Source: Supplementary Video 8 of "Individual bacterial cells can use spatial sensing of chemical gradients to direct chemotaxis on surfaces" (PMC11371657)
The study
The authors use microfluidic devices, cell tracking and a fluorescent reporter to ask how surface-attached Pseudomonas aeruginosa, which move by pili-based twitching, sense gradients of the chemoattractant succinate.

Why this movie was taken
It is one of 16 fields of view from experiments in which the direction of a succinate gradient is switched by 180° so that cells that are not moving can be examined. Cells are a PAO1 pilT mutant expressing PilT-YFP (shown in white); PilT is the pilus retraction motor, and the YFP signal reports where it is in the cell. False-colour blue is a dye; in this movie it labels the medium without succinate (0 mM), so undyed, dark regions have succinate (up to 2 mM). The arrow at the bottom points towards increasing succinate. Flow runs from top to bottom. Single panel; YFP images were taken about every 2.5 min; the printed clock runs from 0.0 to 40.0 min. The movie contains pauses, and some cells are marked by the authors. Scale bar 10 µm.

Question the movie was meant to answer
What, if anything, happens to the distribution of PilT-YFP in stationary cells when the gradient changes direction, and does it bear any relation to the gradient's orientation?

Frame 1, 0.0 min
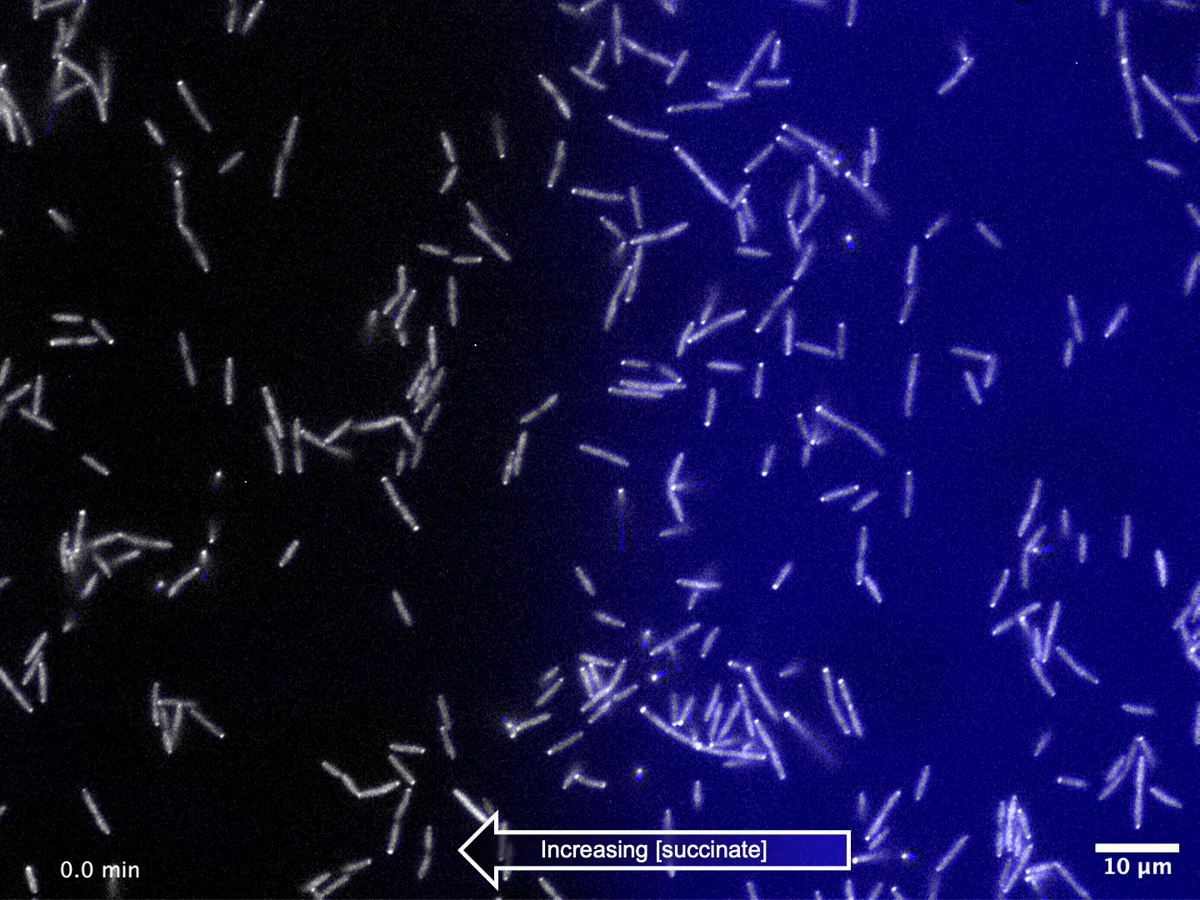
These are surface-attached *Pseudomonas aeruginosa* rods, which twitch by extending type IV pili from a pole, attaching them and pulling them back in. PilT, the ATPase that powers retraction, works at the base of the pilus, so a polar focus of PilT-YFP marks where retraction machinery has gathered, though not that a pilus is pulling at that instant. In other work, the Pil-Chp chemosensory system controls pilus activity and reversals, letting cells change which pole leads.

Here two streams run side by side and succinate diffuses between them, so the gradient should be steepest where the undyed, succinate-rich medium grades into dyed, succinate-free medium. A twitching cell samples both space and time as it travels. A stationary cell given a 180° switch has a difference along its body that flips, but it also sees its overall concentration change, so the two cues must be separated.

At the start, many cells carry a bright PilT-YFP spot at one pole, some have spots at both, and others show mostly diffuse signal through the cytoplasm. Cells lie at many angles. Among separable rods lying roughly along the gradient, the dominant pole faces succinate in 16 and faces away in 10, a lean too weak to judge from one image. One frame cannot show which cells are stationary or whether these foci are stable; this is the baseline before the switch.

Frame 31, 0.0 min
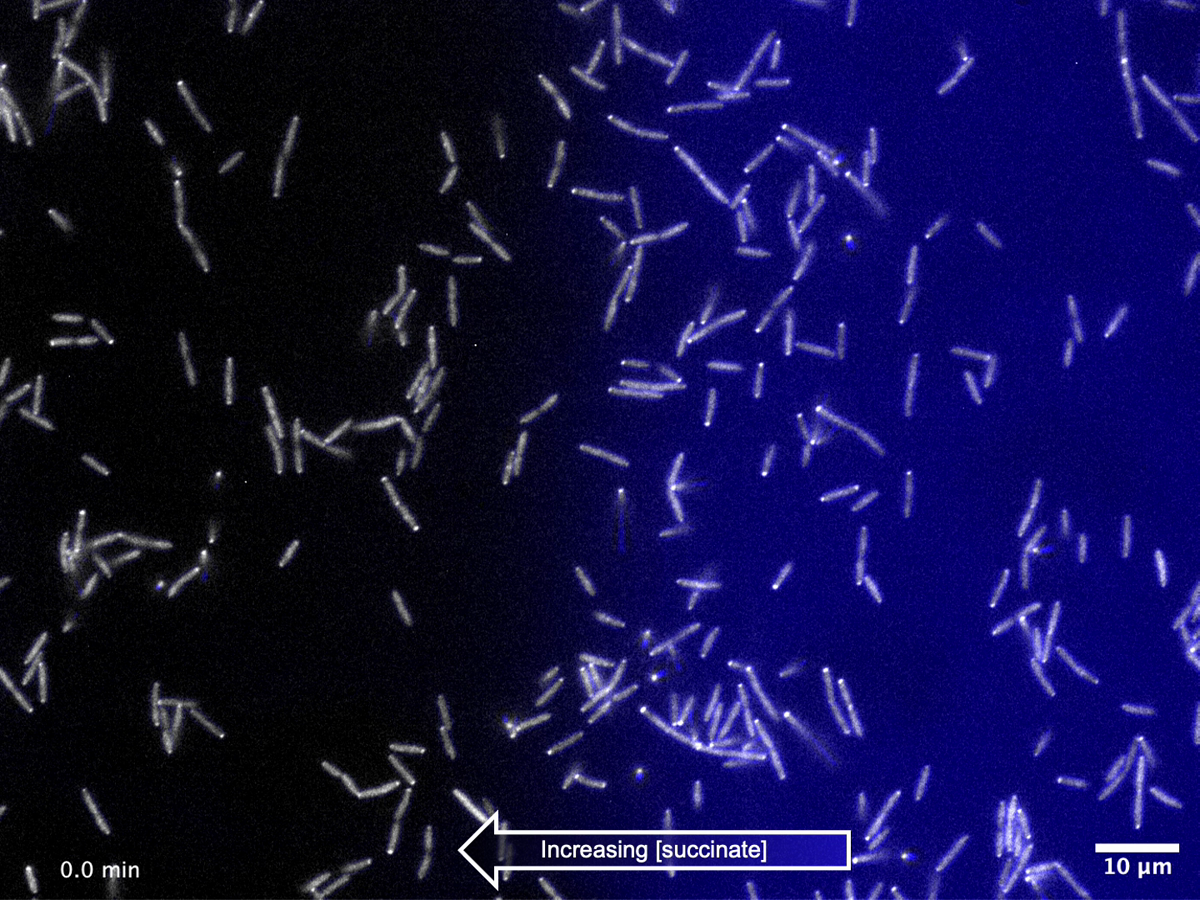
No biological time passes here: the clock stays at 0.0 min and every cell keeps its position and its pattern of PilT-YFP, so this is a pause on the first image. The unchanged polar foci therefore can't be taken as evidence that PilT is stably anchored at those poles, nor can the lack of movement tell us which cells are stationary.

What the pause does give is a clear starting map. Cells straddling the dyed–undyed boundary should experience the largest succinate difference from one pole to the other, whereas those deep in either stream should see nearly uniform succinate, high or absent. If PilT placement follows the gradient, the informative cells will be stationary ones near that boundary and lying roughly along the arrow, because cells lying across it have both poles at similar concentrations.

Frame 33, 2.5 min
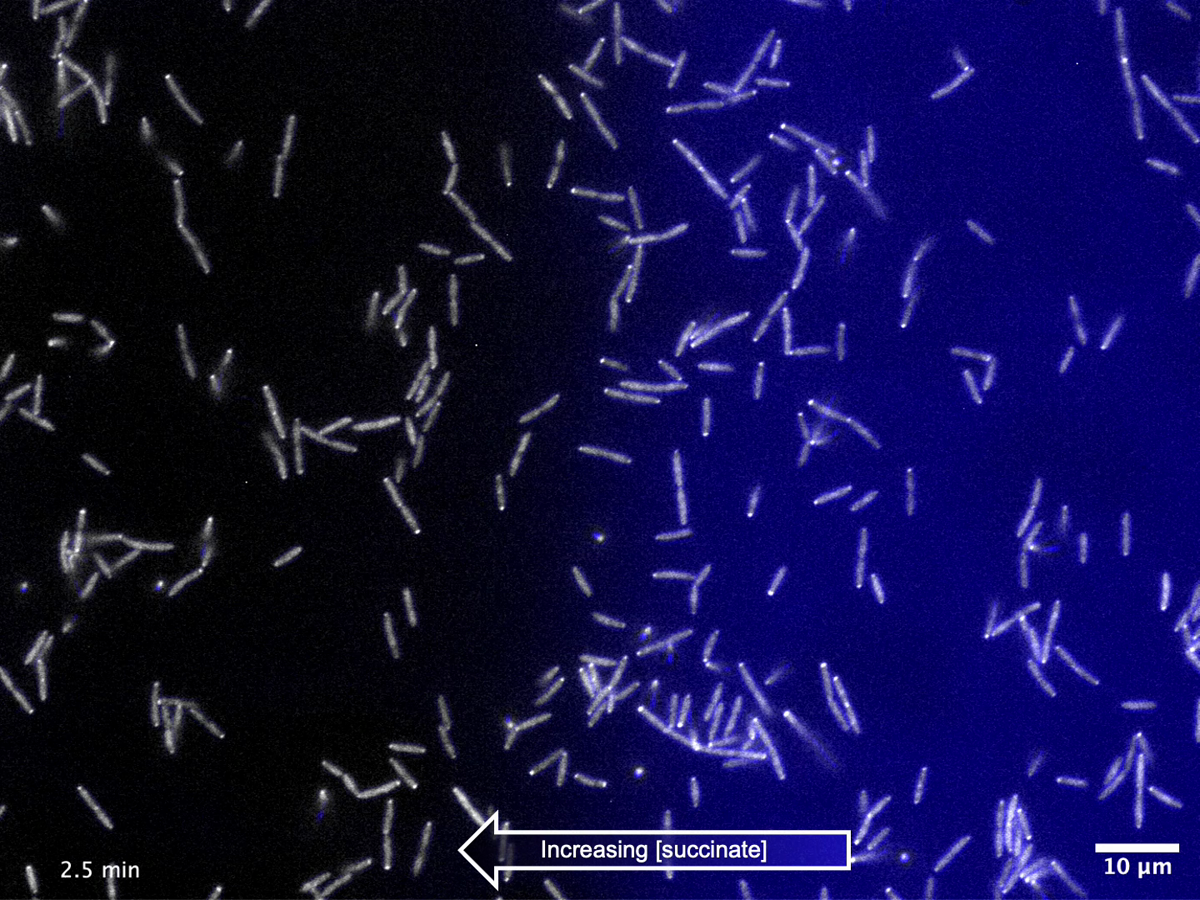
The gradient hasn't been switched yet, as dyed medium still lies on the same side, so this interval shows how PilT behaves under a steady cue. Most cells barely move and can serve as candidate stationary cells. Many keep their pattern: one rod in the succinate-rich stream retains its bright downstream pole, and the long cells bordering the crowded patch near the boundary keep their polar foci. This is the first evidence that PilT-YFP can stay at one pole for 2.5 min, though foci could dissolve and re-form between images.

A minority pivot, shift, leave or appear. One of two side-by-side cells at the succinate-rich edge of the boundary has slid about 3 µm from its neighbour, with its brighter pole at the front. That pace suits twitching and fits retraction at the leading pole, but it moved downstream, so drag from the flow may contribute. Among separable rods lying along the gradient, the dominant pole again faces succinate more often than not (14 against 6). Many are the same cells as before, so this persistence suggests that the weak lean isn't a snapshot accident, but it doesn't make it an independent second sample.

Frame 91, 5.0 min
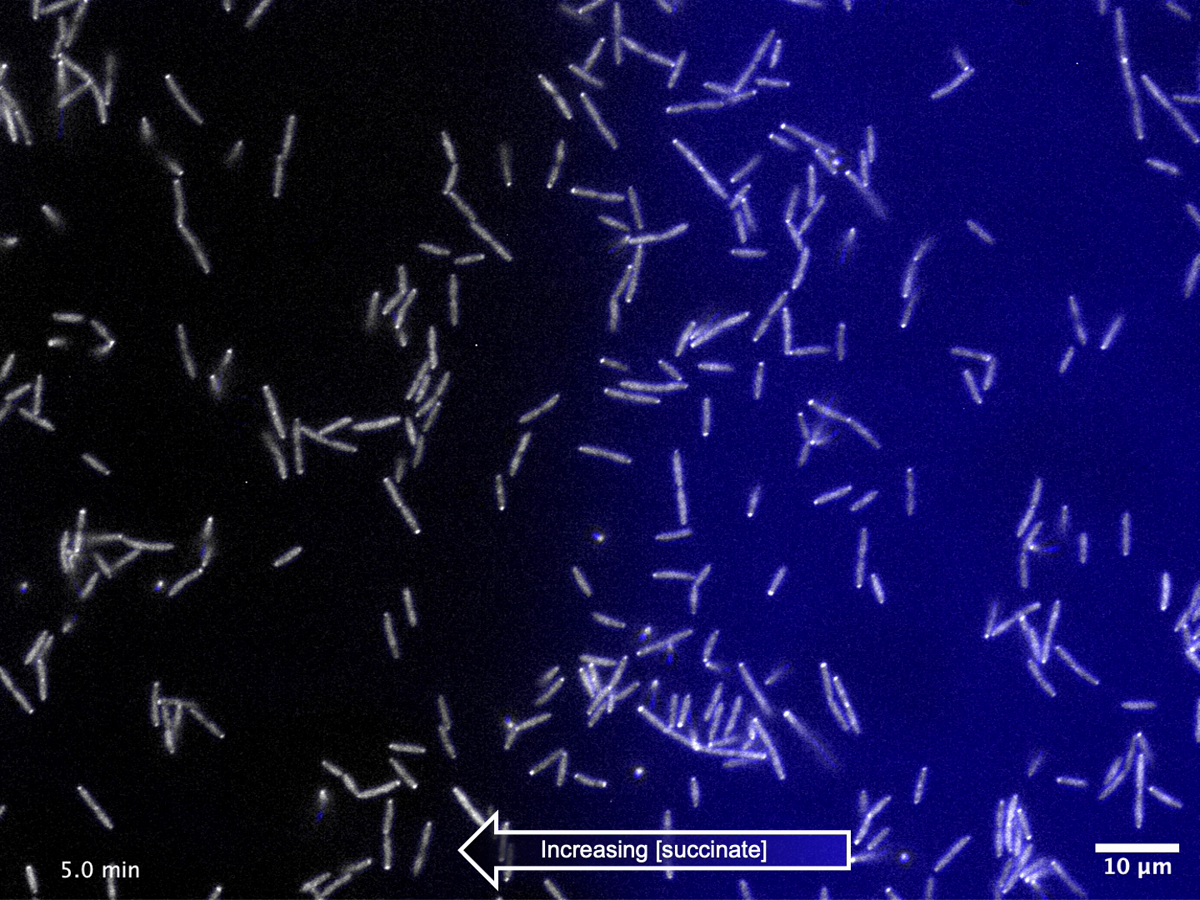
The system shows no resolvable change over this interval. The gradient keeps its original direction, the rods keep their positions, and PilT-YFP stays at the same poles, including the paired foci of rods near the boundary and the single bright poles of cells deep in the succinate-free stream.

Taken literally, this would mean that retraction machinery holds its polar position for another 2.5 min under a steady gradient. However, even the blurred cells, probably attached by one end and free to swing in the flow, hold exactly the same pose, although several cells moved in the previous interval. The printed clock may therefore have advanced over a repeated image, so I wouldn't count this as independent evidence that foci are stable or that these cells are stationary. The pre-switch baseline still rests mainly on the comparison of 0 with 2.5 min, and nothing here tests whether PilT follows the gradient.

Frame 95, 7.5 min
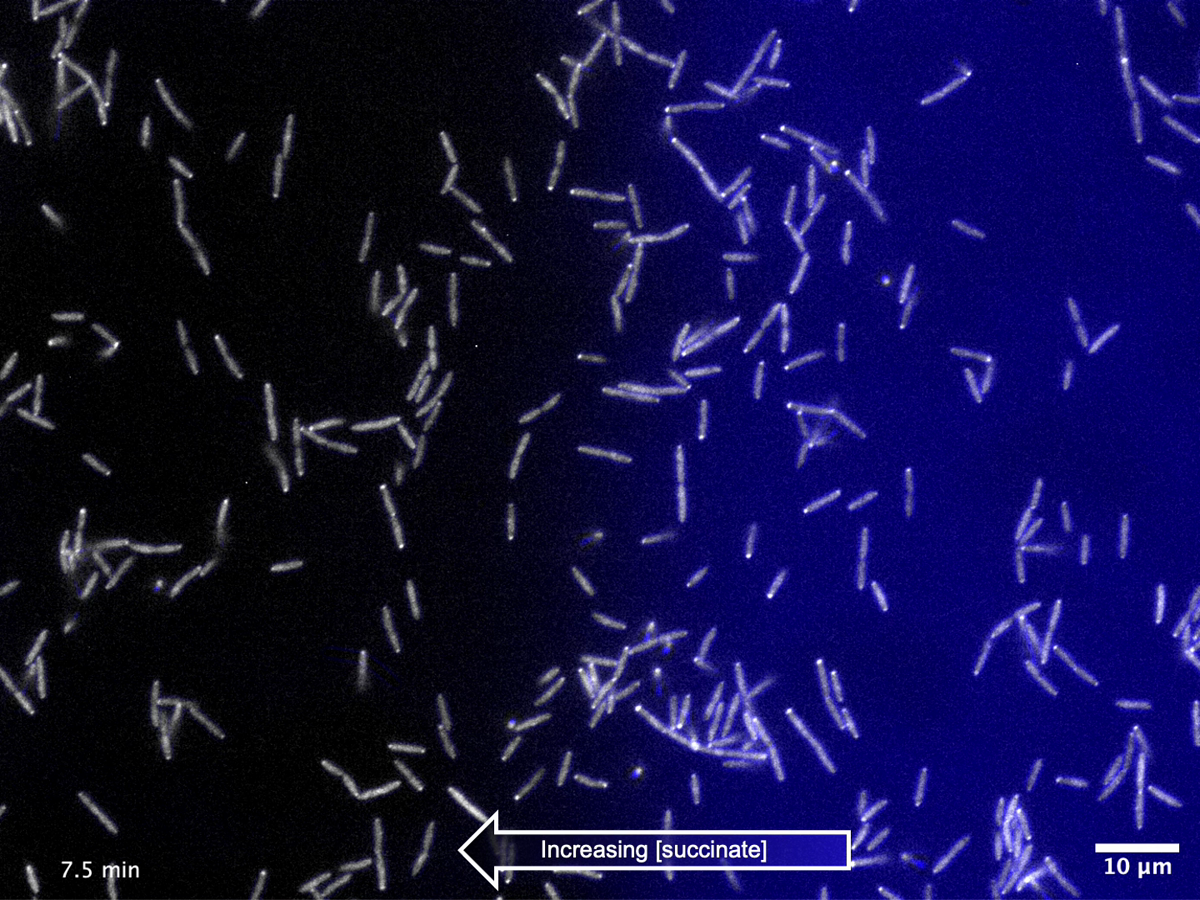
The gradient still points the original way, but the population is active again. Several cells pivot, part from neighbours or leave, while most keep their places. In a V-shaped pair beside the crowded patch, one rod slides about 3 µm away with its PilT-YFP-bright pole in front. That suits retraction at the leading pole, though the cell again travels partly downstream, so flow may help. This renewed movement strengthens the suspicion that the 5.0 min image was a repeat.

Among cells that barely move, the long rods edging the patch keep their bright foci, and a rod there whose downstream body had been out of focus now lies flat with its bright pole still upstream. PilT is not fixed in every cell, however: a long rod in the succinate-rich stream brightens at its upstream pole by about a fifth while keeping its downstream focus. It retains the mid-cell spot it has had from the first image and bends slightly there, possibly an approaching division. PilT can therefore redistribute under a steady gradient, so any response to the switch must exceed this background turnover.

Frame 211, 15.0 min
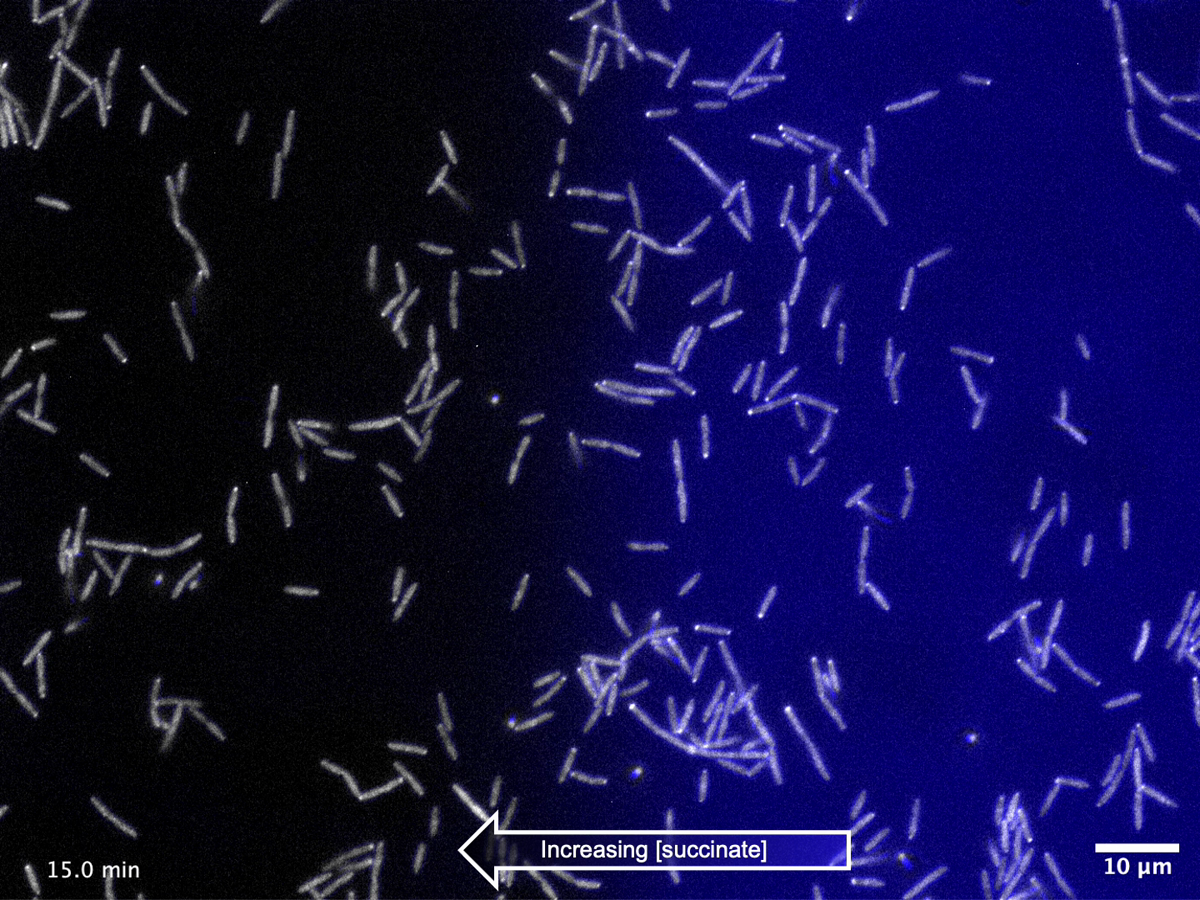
The gradient keeps its original direction, so this is still baseline, with the population twitching, rearranging and probably dividing. The most informative mover is a short rod at the boundary. By the 10.0 min image it has shifted about 4 µm towards succinate with its PilT-YFP-bright pole leading, and by 12.5 min it has gone nearly 2 µm farther, now also downstream; at 15.0 min a similar short rod lies farther downstream, but I can't be sure it is the same one. Flow runs across the gradient, so drag alone can't easily explain the up-gradient step, whereas retraction at the bright pole can. In the dyed part of the boundary, another rod slides about 2 µm towards succinate and downstream between 12.5 and 15.0 min, again with its bright pole in front. Two cells don't establish chemotaxis, though.

The long rod in the succinate-rich stream is replaced by an upstream rod roughly half its length, consistent with division and departure of the downstream daughter. The end left where the mid-cell spot had been carries a focus, as if PilT had gathered where the new pole would form. Another long rod in the dyed stream stays in place and keeps a mid-cell spot.

Beside the crowded patch, a stationary pair retains bright upstream poles, showing foci can persist for minutes at poles not clearly oriented by the gradient.

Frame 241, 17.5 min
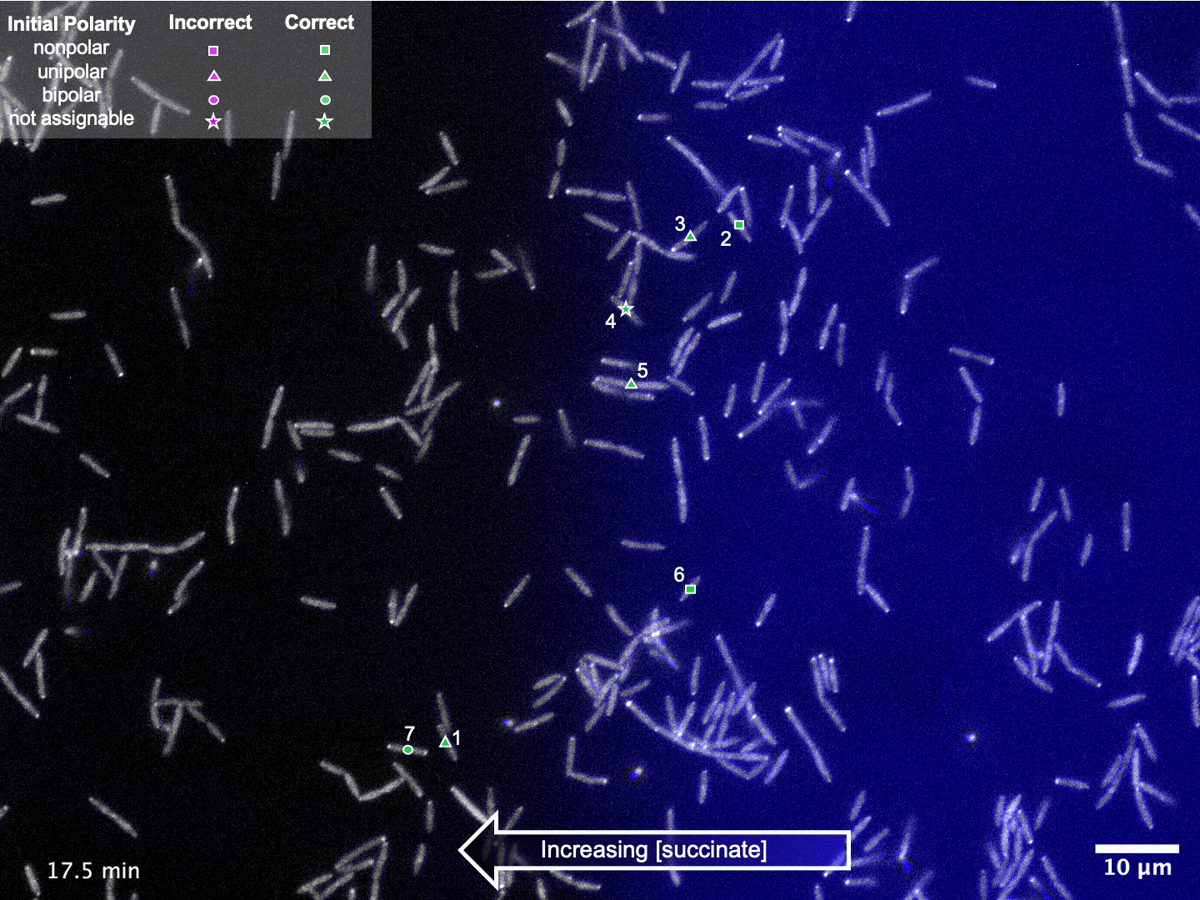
Most of the population stays put under the unchanged gradient, while a few rods pivot or leave. In the succinate-rich stream, a rod beside a chain's upstream end disappears, and two angled rods swing into a parallel pair. Such losses could be twitching away or detachment.

The authors now pause and mark seven cells, which lie within roughly 20 µm of the dye midline on either side of it. The symbol shape records each cell's initial polarity: two nonpolar, three unipolar, one bipolar and one not assignable. The score must concern a repolarisation measured from that starting state, so "correct" most likely describes what the cell does in answer to the switch and not an achievement under the present gradient. These are therefore test cells with their baselines.

The baselines I can see fit those labels. One unipolar rod in the dyed part of the boundary has its succinate-facing pole more than twice as bright as its body, with no focus at the other end. The bipolar rod, in succinate-rich medium, has two nearly equal foci. One of the nonpolar rods is almost even from end to end. If PilT follows spatial differences, the first should lose its advantage at the old pole and the bipolar rod should become lopsided once the gradient flips. All seven are scored correct, but they were chosen because they repolarise.

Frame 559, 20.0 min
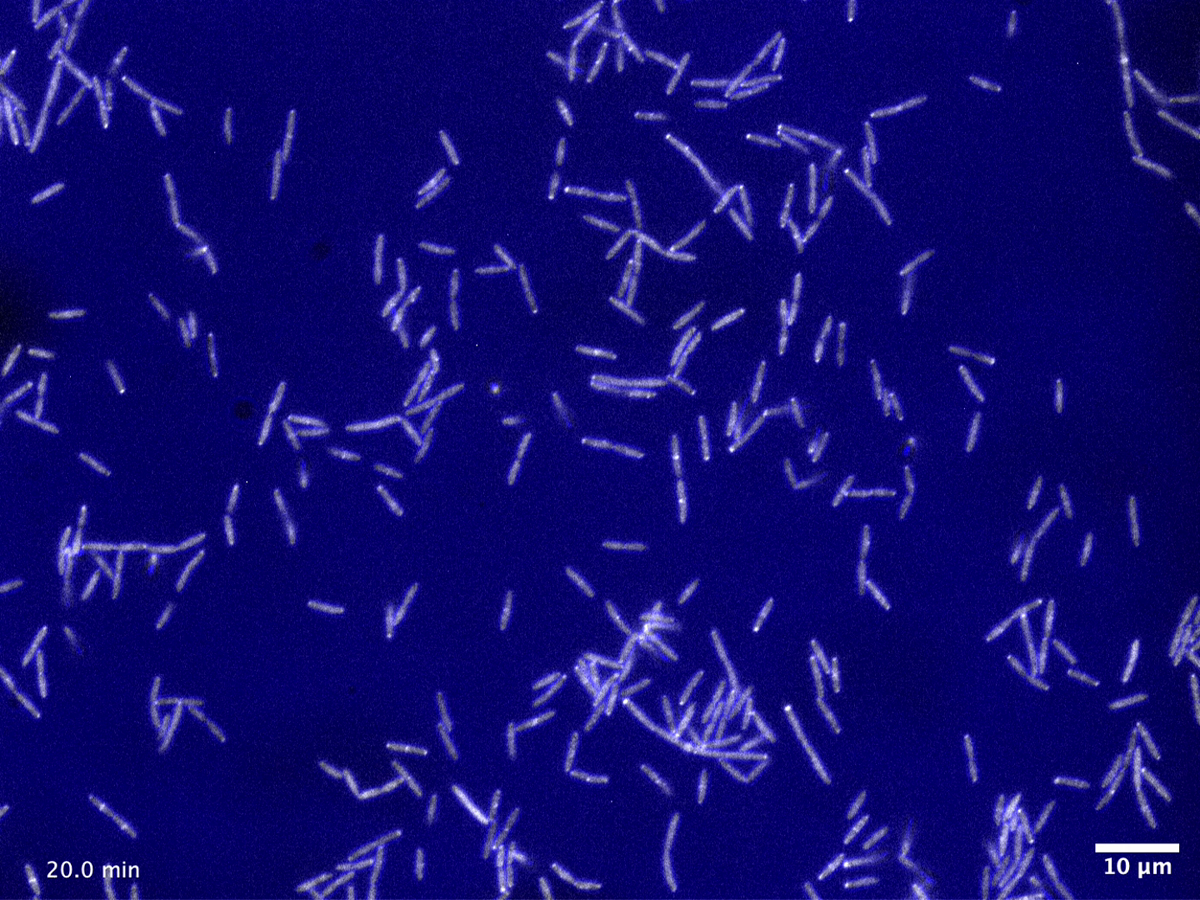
The gradient is being switched: succinate-free medium now covers nearly the whole field, and the dye begins to thin only at the far edge of the formerly poor side, where the new succinate-rich stream is probably arriving. A dark spot at the opposite edge is more likely a fixed shadow than remaining succinate. For the moment, cells on the formerly rich side have lost most of their succinate, a drop in time with little difference left between their poles. Most cells on the other side stay at about zero. This brief state helps separate a response to falling concentration from a response to a spatial gradient.

PilT-YFP isn't visibly wiped from the poles. In the formerly rich stream the marked bipolar rod keeps two nearly equal foci although its medium has gone from almost undyed to fully dyed, and the marked unipolar rod near the old boundary keeps the same bright pole, still about twice its body. A fall in succinate alone has therefore not reorganised these two cells by this image.

Surface life continues: a bent rod now appears as two shorter cells with a gap between them, probably completed division, while a parallel pair splays apart and other cells shift or arrive. The reversed gradient has not yet formed, so its effect on polarity remains untested.

